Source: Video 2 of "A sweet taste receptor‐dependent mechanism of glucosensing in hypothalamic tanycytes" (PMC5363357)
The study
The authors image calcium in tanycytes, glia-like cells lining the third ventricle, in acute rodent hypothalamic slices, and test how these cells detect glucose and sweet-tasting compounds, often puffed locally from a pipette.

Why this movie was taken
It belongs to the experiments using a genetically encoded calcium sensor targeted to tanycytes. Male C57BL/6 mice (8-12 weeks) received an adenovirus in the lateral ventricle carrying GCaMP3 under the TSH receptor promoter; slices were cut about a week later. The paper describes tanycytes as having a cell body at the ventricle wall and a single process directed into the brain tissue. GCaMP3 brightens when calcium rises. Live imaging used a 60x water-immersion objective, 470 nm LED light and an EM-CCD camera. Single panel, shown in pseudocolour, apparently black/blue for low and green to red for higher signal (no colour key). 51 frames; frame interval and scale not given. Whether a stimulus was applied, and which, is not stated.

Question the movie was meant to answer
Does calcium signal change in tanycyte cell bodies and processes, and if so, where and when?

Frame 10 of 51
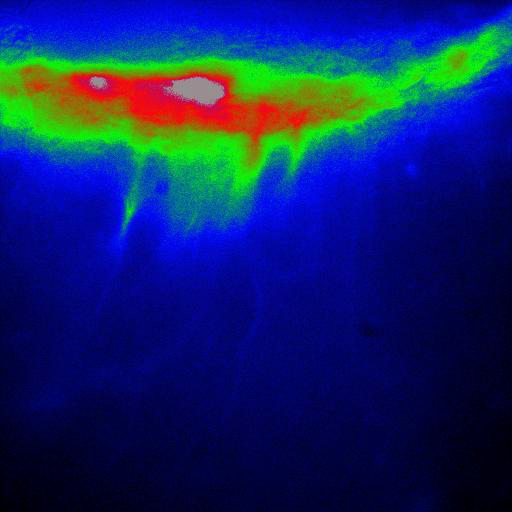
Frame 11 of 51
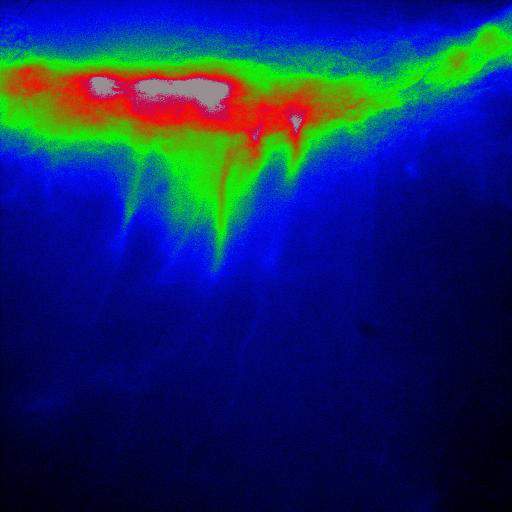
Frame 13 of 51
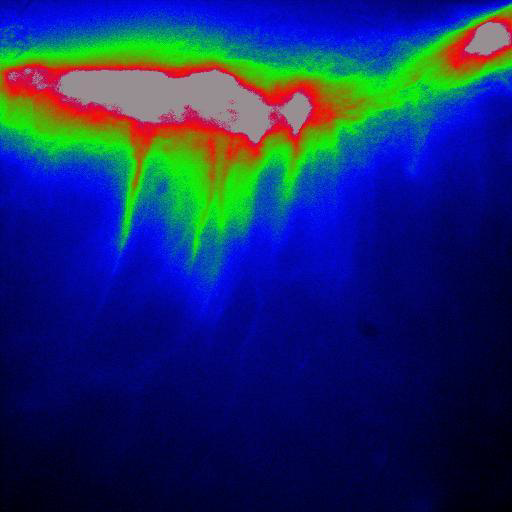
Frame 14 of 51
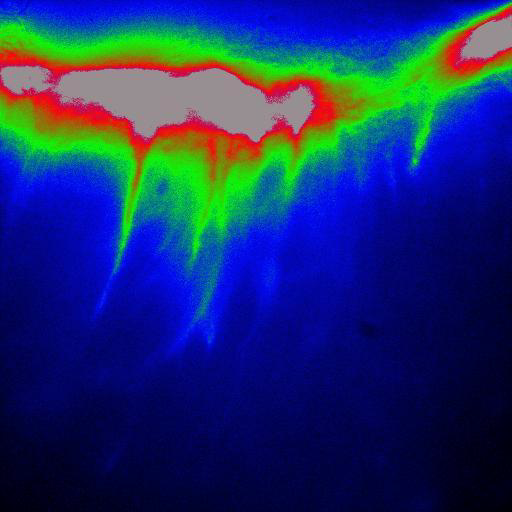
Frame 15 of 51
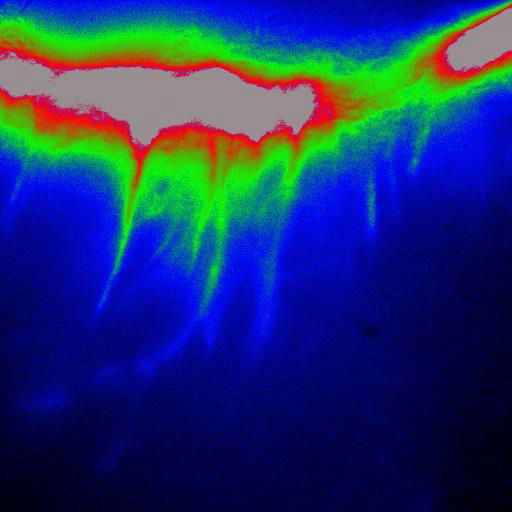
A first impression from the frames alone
A deep, broad site is reactivated many times and may be a contact structure. Seen: a broad, soft-edged patch far from the ventricle, on a branch that bends to run obliquely across the tissue, brightens around frames 10, 15-16, 18-19, 25-27, 31-32 and 46-49. In frames 10 and 25 no convincingly lit path joins it to the layer, and in frames 25-26 signal extends from it toward the fork. Inference: it could be an endfoot or contact zone on a vessel or neuron with its own calcium excitability. Tanycyte processes are known to end near vessels and neurons. An infected cell other than a tanycyte, or an out-of-focus process, remains possible.

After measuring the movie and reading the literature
Deep tanycyte branch lights up in separate spots
In one brain slice, a deep side branch under the ventricle lining brightens at three separate spots rather than one, and in 2 of 9 brightenings no signal was seen arriving along the branch, but nothing in the movie shows that the spots touch a vessel or a neuron.

What cannot be tested comes first. The movie is one focal plane of one slice, with no vessel or neuron label, no frame interval and no scale. It cannot show that the deep patch is a contact structure, that it belongs to one cell, or what triggers it.

The brightening itself is real. With no drift, the events exceed quiet-frame noise and survive subtraction of the haze. But the first reader's single patch is at least three fixed sites along an oblique branch, each with three events: a far spot at frames 10, 15 and 46, a middle spot at 16, 25 and 49, and a spot nearer the fork at 15, 18 and 31.

Do they fire on their own? I searched for any preceding or simultaneous signal along the visible branch and in a ring around each site. Two of nine events are clean: frames 46 and 49. The first of these is small, close to the ceiling of chance peaks in quiet frames. Two are qualified: at frame 10 a neighbouring process had just lit up, and at frame 25 the middle spot jumps strongly while a smaller proximal rise occurs in the same frame. The other five follow or coincide with nearby signal, including the first outward wave from the layer. The reader's inward spread at frames 25-26 is present but fades before reaching the fork. So the proposed refutation, deep signal always following proximal signal, fails only for a minority of events.

Is the place special? Probably not. In Movie 1, the same field, the middle and near spots are silent by the same detector, while other processes show isolated deep events and one repeatedly carries signal from depth toward the ventricle. The sites are wider than thin processes, but a Movie 1 process event is equally wide, so defocus could explain the breadth.

The source paper states that tanycyte processes carry calcium signals both ways and cites the GCaMP3 movies; its text and the figures opened (4 to 8) neither describe nor plot these spots. Protrusions that contact vessels and neurons are known anatomically, a soma-evoked wave down the process is known, and independent compartments are known in another radial glial cell. What is left as new is small: separable distal sites in one slice, with two clean local events.

Best reading: local and propagating calcium events in distal tanycyte processes, some crossing or out of focus. The contact idea stays open and unsupported.

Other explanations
(1) Endfoot, bouton or swelling on a vessel or neuron with its own excitability: about 15%. For: wide, fixed sites, events at f46 and f49; such protrusions exist and touch vessels and neurons. Against: no marker; B and C lie mid-branch; equally wide and isolated events occur on other processes. Not exclusive of the best explanation.
(2) Arrival by out-of-focus or crossing processes accounts for all events: about 15%. For: widefield blur, left process lit before A at f10, second branch at f20, same-frame proximal signal at f25. Against: no visible preceding signal at f46 or f49.
(3) A labelled non-tanycyte: about 4%. For: oblique course, blob-like B. Against: reported specificity and a resting line traced back to the fork.
(4) Artefact (drift, colour table, scatter): about 1%. Haze rises by up to 40 units but smoothly; events remain after local subtraction.

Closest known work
NEAREST: PMC5363357 (source, opened): process calcium travels both ways, citing these GCaMP3 movies. Left as new: three separable distal sites, and 2 of 9 events without visible arrival.
PMC7322081 (opened at passages): stimulating one soma sends Ca2+ down the process at 2.4 um/s. Same: outward travel. Differs: evoked at the soma; no deep local onset in the passages read.
PMC7818493 (opened at passages): swellings, boutons and endfeet on tanycyte processes touching vessels and neurons. Same: candidate structures. Differs: anatomy, no calcium traces.
PMC8806189 (opened at passages): local calcium transients in Mueller glia lateral processes independent of the stalk. Same: compartments in a radial glial cell. Differs: retina, development.
PMC5589884 (opened at passages): TRH raises calcium in tanycyte bodies and projections; no local events in the passages read.
PMC5681271 (opened at passages): delayed ATP wave into the parenchyma, similar speed to process Ca2+.
PMC3605593 (opened at passages): review; processes close to capillaries and neurons.
PMC6476911 (opened by word search): no match for propagation terms.

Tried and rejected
One patch reactivated six times: rejected, three sites. All events independent of proximal signal: rejected, only 2 of 9 clean and 2 qualified. All events follow proximal signal along the visible branch: rejected for f46 and f49 only. My earlier reading of f25 as having no proximal match: narrowed, because a peak-pixel test finds same-frame proximal z 9.3. My earlier reading of C f18 as leading the fork: narrowed; C rises more at f18 but the path toward the fork rises in the same frame. Uniquely isolated site: rejected. Movie 1's (61,372) spot as the same site as A: rejected on position and angle. Tests that cannot be run here: depth reconstruction, vessel or neuron labels, lag in seconds, real size (frame interval and scale not given), a second slice.

